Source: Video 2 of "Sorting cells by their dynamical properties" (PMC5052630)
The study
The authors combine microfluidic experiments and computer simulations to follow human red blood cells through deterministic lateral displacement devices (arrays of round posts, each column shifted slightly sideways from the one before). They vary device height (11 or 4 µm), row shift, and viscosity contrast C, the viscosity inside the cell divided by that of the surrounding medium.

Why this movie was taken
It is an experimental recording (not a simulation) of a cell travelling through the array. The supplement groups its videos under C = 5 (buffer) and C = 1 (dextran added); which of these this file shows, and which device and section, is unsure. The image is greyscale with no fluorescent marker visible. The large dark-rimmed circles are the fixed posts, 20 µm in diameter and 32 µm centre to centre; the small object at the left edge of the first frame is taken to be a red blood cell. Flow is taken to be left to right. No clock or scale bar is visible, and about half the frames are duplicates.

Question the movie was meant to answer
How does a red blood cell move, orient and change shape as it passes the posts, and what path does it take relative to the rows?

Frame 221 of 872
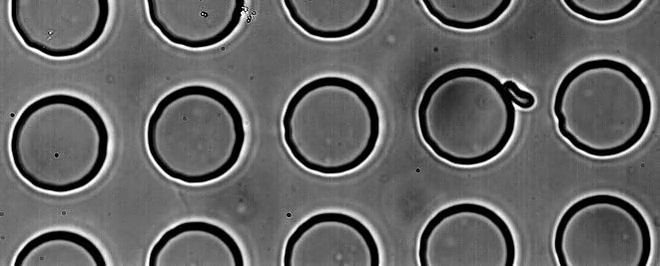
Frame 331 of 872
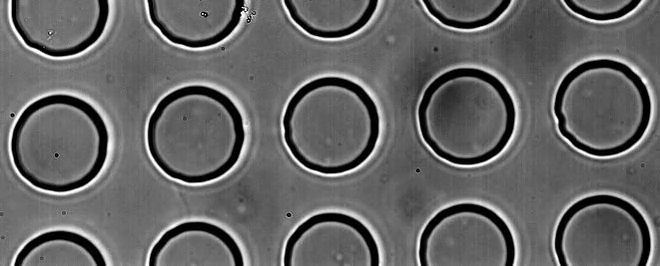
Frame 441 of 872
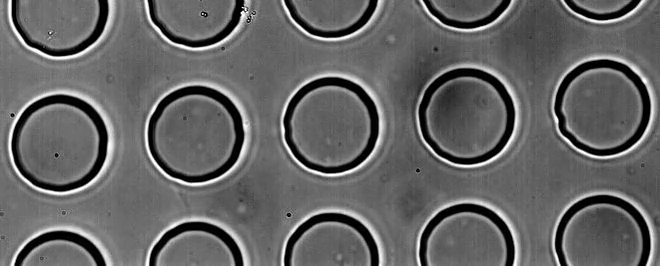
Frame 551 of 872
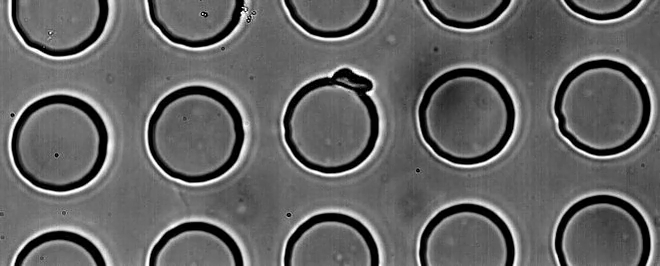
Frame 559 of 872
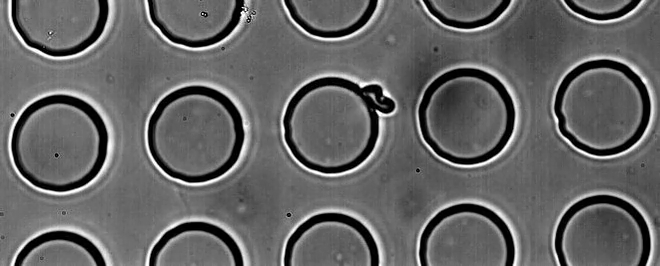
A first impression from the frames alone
Buckling recurs on downstream shoulders and relaxes in the next contraction. Seen: the second cell is bent at 221-224 and sharply folded near 261-267. The third cell is notched at 559 and 611, but a straight dumbbell at 627-633 as it approaches and passes beneath the fifth post. Established knowledge: flow slows as a passage widens, and the red cell shell bends easily while resisting area change. Inference: the faster rear runs into a slower front, so lengthwise compression buckles the shell. Contact with the post and the bending of streamlines around it are alternative causes. The 15-16 column geometry would load a cell repeatedly, so fold depth might report bending stiffness.

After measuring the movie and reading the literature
Red cells fold while leaving posts, then straighten
In this movie two of five red blood cells visibly folded as they left the back of posts in a microscopic post array and straightened again along the next post; a calculated flow suggests, without proving it, that the cells are squeezed end to end and then pulled out.

The folding is real; its cause is not settled. The tests that would settle it (measured flow, stiffened cells, different speeds, shear as a competing predictor) were not or could not be run, and the test I could run passes in only part of the cells.

Five red cells cross the field. Two visibly fold on downstream shoulders. The third is nearly straight as it rounds a post (541-549), kinked behind it (555-573), straight beneath the next (597-603), V-folded behind that one (607-615), then a straight dumbbell (627-633). The second bends at 221-231, straightens, and folds at 261-265 before leaving the field. At its earlier posts it does not clearly fold.

A rigid disc presents its full diameter in some direction, yet the third cell's longest dimension falls from about 10.5 to 8.3-8.8 µm and recovers, so this is deformation. Median length is lower downstream in all five cells, but by only about 3% in two. The shortest length falls downstream in 14 of 21 passages and elsewhere in 7.

I calculated flow in an empty array of this geometry and sampled stretching along each cell's axis. It is negative downstream and positive upstream for all five. Length change follows it in three cells (rho 0.51-0.60) but not in cells 4 and 5 (0.06, 0.22). Against circular shifts, two of five cells pass 0.05, barely; the five-cell mean gives p = 0.0004. This shows locking to post position consistent with end-to-end compression, not proof of it. Nothing shows a buckling threshold or a stiffness readout.

The first reader's picture needs two corrections. Folds are not confined to downstream shoulders: the third cell carries one onto the next upstream face (485-497) and the fifth is curved over a post (835). And straightening occurs mainly along the front of the next post.

In s6, the only other experiment, three passages inspected by eye, chosen for visible folding, show folding and then straightening. Simulated cells deform mildly on both sides and decide nothing.

The paper's Fig. 2a is a stroboscopic picture of this field and evidently of the third cell, kinks included; Fig. 6b shows trilobe cells on downstream shoulders, attributed to shear. PMC8303182 already reports reversible folding in tilted obstacle arrays. What is left is the fold-unfold cycle within one post period, in two cells here. It is an ordinary, plausible effect needing many cells and controls.

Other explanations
1. Shear and partial tank-treading beside the post, the paper's explanation of trilobe shapes at C = 1. For: s6 shows trilobes and V-folds at the same place. Against as sole cause: length changes follow the sign of the modelled axial rate in 3 of 5 cells. Not separated by any test here. About 0.25 as main cause.
2. Contact or lubrication with the post, the rear held while the front swings into the gap. For: the rear tip touches or overlaps the rim at 221, 559 and 611. Against: the s6 cell at 363-369 stays folded clear of the post and cell 5 is curved in mid gap (827-831). About 0.12.
3. Rigid tumbling or rolling seen in projection. For: cells 1, 4 and 5 change tilt. Against for cells 2 and 3: length falls and the outline is V- or S-shaped. Below 0.05 for cells 2 and 3; likely for much of cells 1 and 4.
4. Optical or segmentation artefact at the rim. It affects area and solidity; the notches are visible away from the rim. Below 0.05 for the folds, but it may add to the 3% length differences in cells 1 and 2.
5. Shape particular to a cell. For: cell 3 enters folded, cell 5 keeps a curve, and folds are clear in only 2 of 5 cells. It may decide which cells fold, but does not explain the cycle within cell 3.

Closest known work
PMC8303182 (opened, passages) is the nearest: red cells in a tilted obstacle array deform reversibly, with highly folded shapes, knizocytes and strongly bent discocytes, and timed deformation and relaxation. Same: reversible folding of red cells in this kind of array. Differs: 7 µm gaps, 2-25 Pa, changes timed on entering and leaving the array, relaxation over seconds; no fold-unfold cycle within one post period in the passages read. Left as new: that cycle, seen in 2 of 5 cells.
PMC5052630 (source, opened): pictures the folds; no phase measurement and no compression mechanism.
PMC4213443 (opened, passages): glutaraldehyde-stiffened red cells read by lateral displacement in such arrays; no folding by post angle in the passages read.
PMC7303906 (not opened, abstract only): red cell signature on leaving a constriction depends on membrane elasticity.

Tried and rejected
Solidity and hull deficit as bend measures: rejected, overlap with the rim lowers them beside posts. Rigid tumbling: rejected for cells 2 and 3 on length and outline. "Downstream only": rejected (7 of 21 passages; cell 3 at 485-497; cell 5 at 827-835). Axial compression as a rule for every cell: not supported (cells 4 and 5). Simulations as a control: mild deformation on both sides, undecided. Shear against compression: not separated.

